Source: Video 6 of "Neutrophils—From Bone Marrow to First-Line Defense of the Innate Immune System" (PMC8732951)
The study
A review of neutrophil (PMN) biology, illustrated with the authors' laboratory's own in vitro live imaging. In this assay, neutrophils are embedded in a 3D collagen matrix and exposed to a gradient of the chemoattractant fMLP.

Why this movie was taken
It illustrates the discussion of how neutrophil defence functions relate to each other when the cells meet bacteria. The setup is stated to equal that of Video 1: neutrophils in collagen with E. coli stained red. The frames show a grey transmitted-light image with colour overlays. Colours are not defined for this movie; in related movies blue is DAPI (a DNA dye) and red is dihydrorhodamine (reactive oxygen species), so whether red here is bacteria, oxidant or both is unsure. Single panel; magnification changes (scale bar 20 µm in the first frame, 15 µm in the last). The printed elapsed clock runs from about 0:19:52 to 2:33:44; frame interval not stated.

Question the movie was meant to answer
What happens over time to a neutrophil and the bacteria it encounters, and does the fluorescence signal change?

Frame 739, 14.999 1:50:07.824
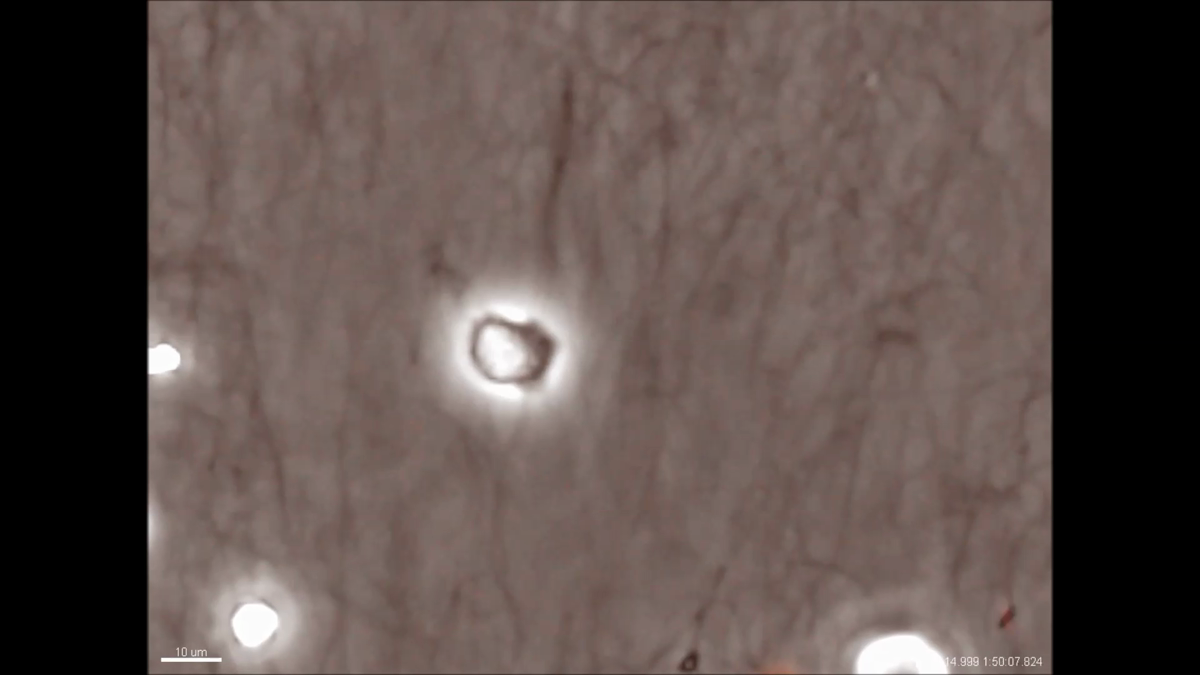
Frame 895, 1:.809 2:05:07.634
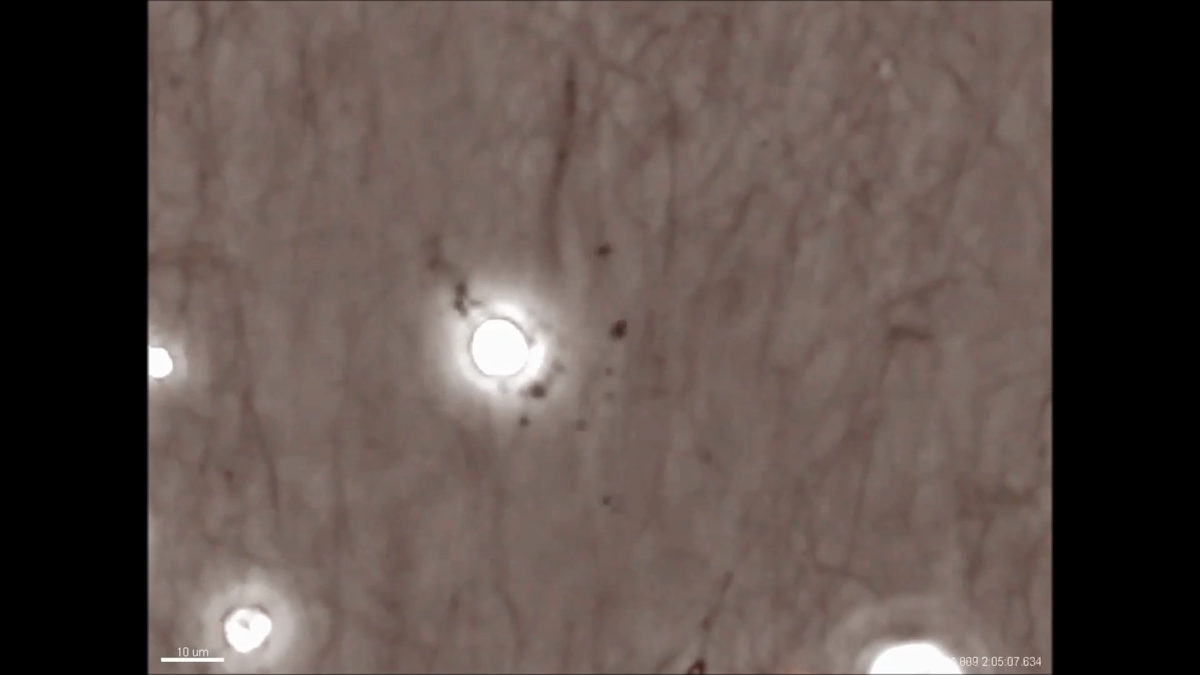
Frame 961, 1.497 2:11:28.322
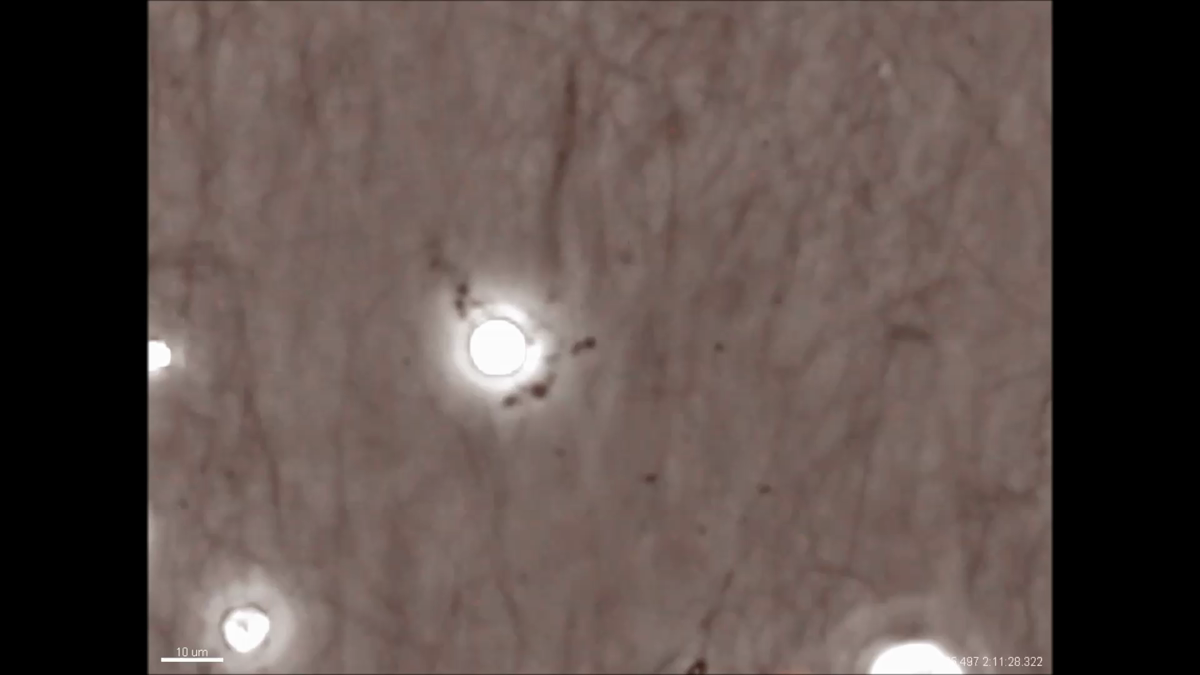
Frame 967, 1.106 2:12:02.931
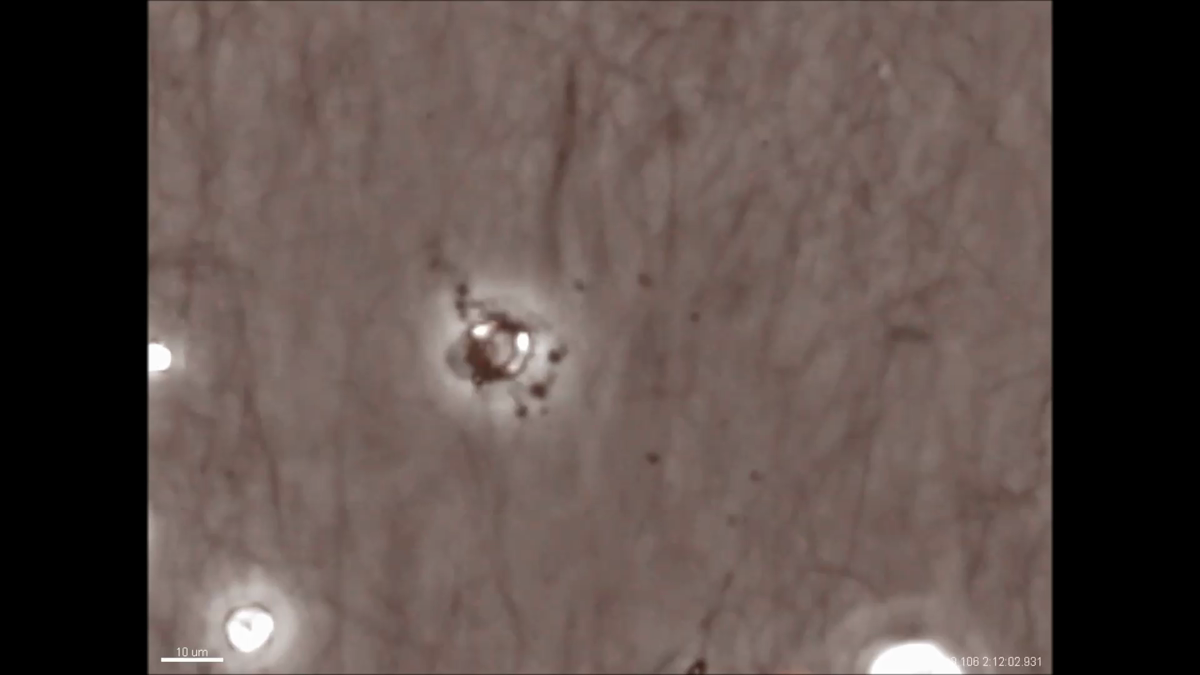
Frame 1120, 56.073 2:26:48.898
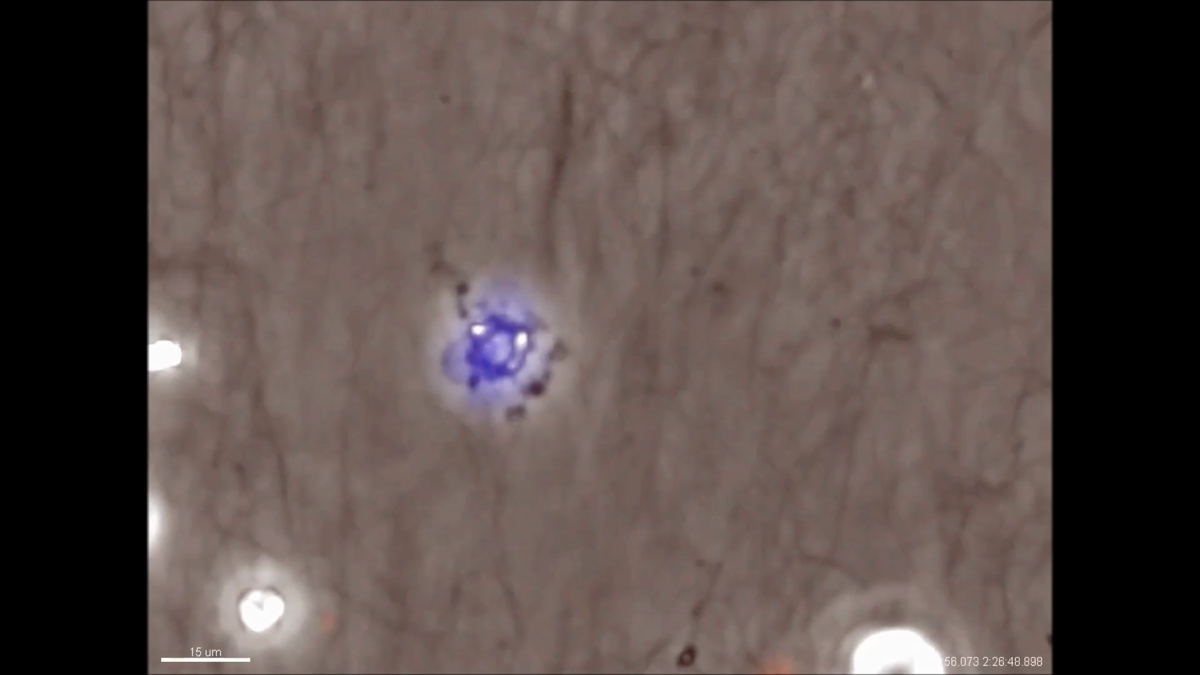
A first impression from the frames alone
Dark bodies appear around the neutrophil about 14 minutes before its membrane fails. The frames show bodies from 1:57:10, a compact refractile sphere through 2:11:28, and optical collapse by 2:12:03 with DNA dye access only afterwards. If bacteria came from inside, the cell lost them while still retaining its dense cytoplasm and excluding dye. That would resemble expulsion or a limited, resealed breach rather than bursting. If they were on the surface, the cell detached them while retracting. Neutrophils are usually thought to release ingested bacteria only on death, so the order matters. The cause is inference.

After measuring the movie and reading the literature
Dying neutrophil sheds bacteria before it bursts
In one filmed neutrophil, moving dark bodies, probably E. coli, suddenly ring the cell about 15 minutes before it collapses and takes up DNA dye; the source paper already describes this same cell as releasing swallowed bacteria and then undergoing NETosis.

The sequence is real in one cell. The tests that would show where the bodies came from, an inside/outside stain and 3D imaging, do not exist for this movie, so release from inside remains an inference.

A neutrophil that has stopped crawling sits spread in the collagen for over an hour. Between printed times 1:57:03 and 1:57:10 dark bodies appear around it: objects near the cell go from none at frames 793-805, and one small one at frame 809, to seven at frame 813, while control areas stay at zero or one. The grey version of the same recording shows the jump in area between 1:56:51 and 1:57:19, although its object count is noisy. These are one event shown twice.

The cell does not burst then. It keeps its spread outline until about 1:58 and is a bright sphere by 1:58:49. It stays compact until 2:11:49, collapses by 2:12:03, and DNA dye is visible from about 2:12:38. The halo tints the blue measure, so weak earlier entry would be missed.

The bodies are probably E. coli, because many move and spread. Against this, they carry no red signal, unlike one free rod, and some counted objects never move. Bodies come before the large change in shape, which favours release over uncovering by retraction, but uptake was not visible in the frames viewed and bacteria under the cell cannot be excluded. I give internal origin about 55%.

The event is not general. In Video 1, same set-up, 2 of 2 red-labelled neutrophils collapse with their red objects in place, and one leaves a dark remnant as it rounds, which supports the debris rival. In Video 7 the 1 cell followed sheds nothing. A second Video 6 neutrophil, cut by the image edge, may show the same order. So the score is one clear cell, one suggestive cell, and none in three other movies.

The source paper states the finding: the Video 6 cell took up 6-8 E. coli, released them and still underwent NETosis, with the bacteria apparently alive. Its Figure 7 gives sphere, sudden rupture and dye entry. Rounding before rupture is established, and mouse neutrophils have been filmed expelling a yeast without lysis, so the premise that release happens only on death is wrong.

What is left is a timing of about 15 minutes in one cell, a detail rather than a discovery.

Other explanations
1. Bacteria on or beneath the spread cell, uncovered or detached as it retracts: about 30%. For: one plane, halo, some bodies stay at fixed sites. Against: first bodies precede the large shape change by about 1.5 min. Not excluded.
2. Host blebs, membrane remnants or other debris: about 12%. For: no red; irregular shapes; a Video 1 cell leaves a dark non-red remnant while rounding; neutrophils in NETosis leave membrane behind when rounding. Against: many bodies move and separate over minutes with the contrast of free swimmers.
3. Free swimmers drawn to a dying cell: about 7%. For: swimmers occur before and after. Against: simultaneous appearance within one or two acquisitions, controls empty.
4. Early leak at 1:57: about 10% for a brief resealed breach (overlaps with release); full lysis very unlikely. Against: refractile cell and no visible DAPI until 2:12, with the halo limit stated above.
5. Focus shift, splice or repeated frames: about 2%. Against: fibres stay in the same focus and both renderings agree.

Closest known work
Nearest: PMC8732951, the source paper (opened): same cell, same order, same reading. Left as new: only a measured interval of about 15 min, without visible DAPI, in 1 cell.
PMC6138659 (opened at passages): human neutrophils in NETosis adhere, retract, round up, then rupture; same end sequence; no expelled bacteria in the passages read.
PMC6734394 (opened at passages): mouse neutrophils filmed expelling Cryptococcus without lysis; same idea, but a yeast and no later NETosis in the passages read.
PMC6746390 (abstract only): zebrafish neutrophils pass fungal spores to macrophages.
PMC3430864 (abstract only): Candida expelled from macrophages without lysis.
References 319-323 of the source were not identified or read.

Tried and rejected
Treating the two halves of the movie as a repeat: rejected, same clock and same cell.
Red tint as identification of the bodies: negative, while the same measure finds a red free rod; an earlier rod measurement hit the black border and was discarded.
Bright-core area as cell size: failed before frame 829, so shape change was judged by eye.
Automated scale-bar reading: unreliable, not used.
Blue excess before collapse: reflects halo tint, used only as a baseline.
Searches for E. coli expulsion from neutrophils, hemolysin and gonococcal egestion gave no closer paper.
Not done: tracking of single bodies, automated counting at the left-edge cell, Videos 2, 3 and 5.

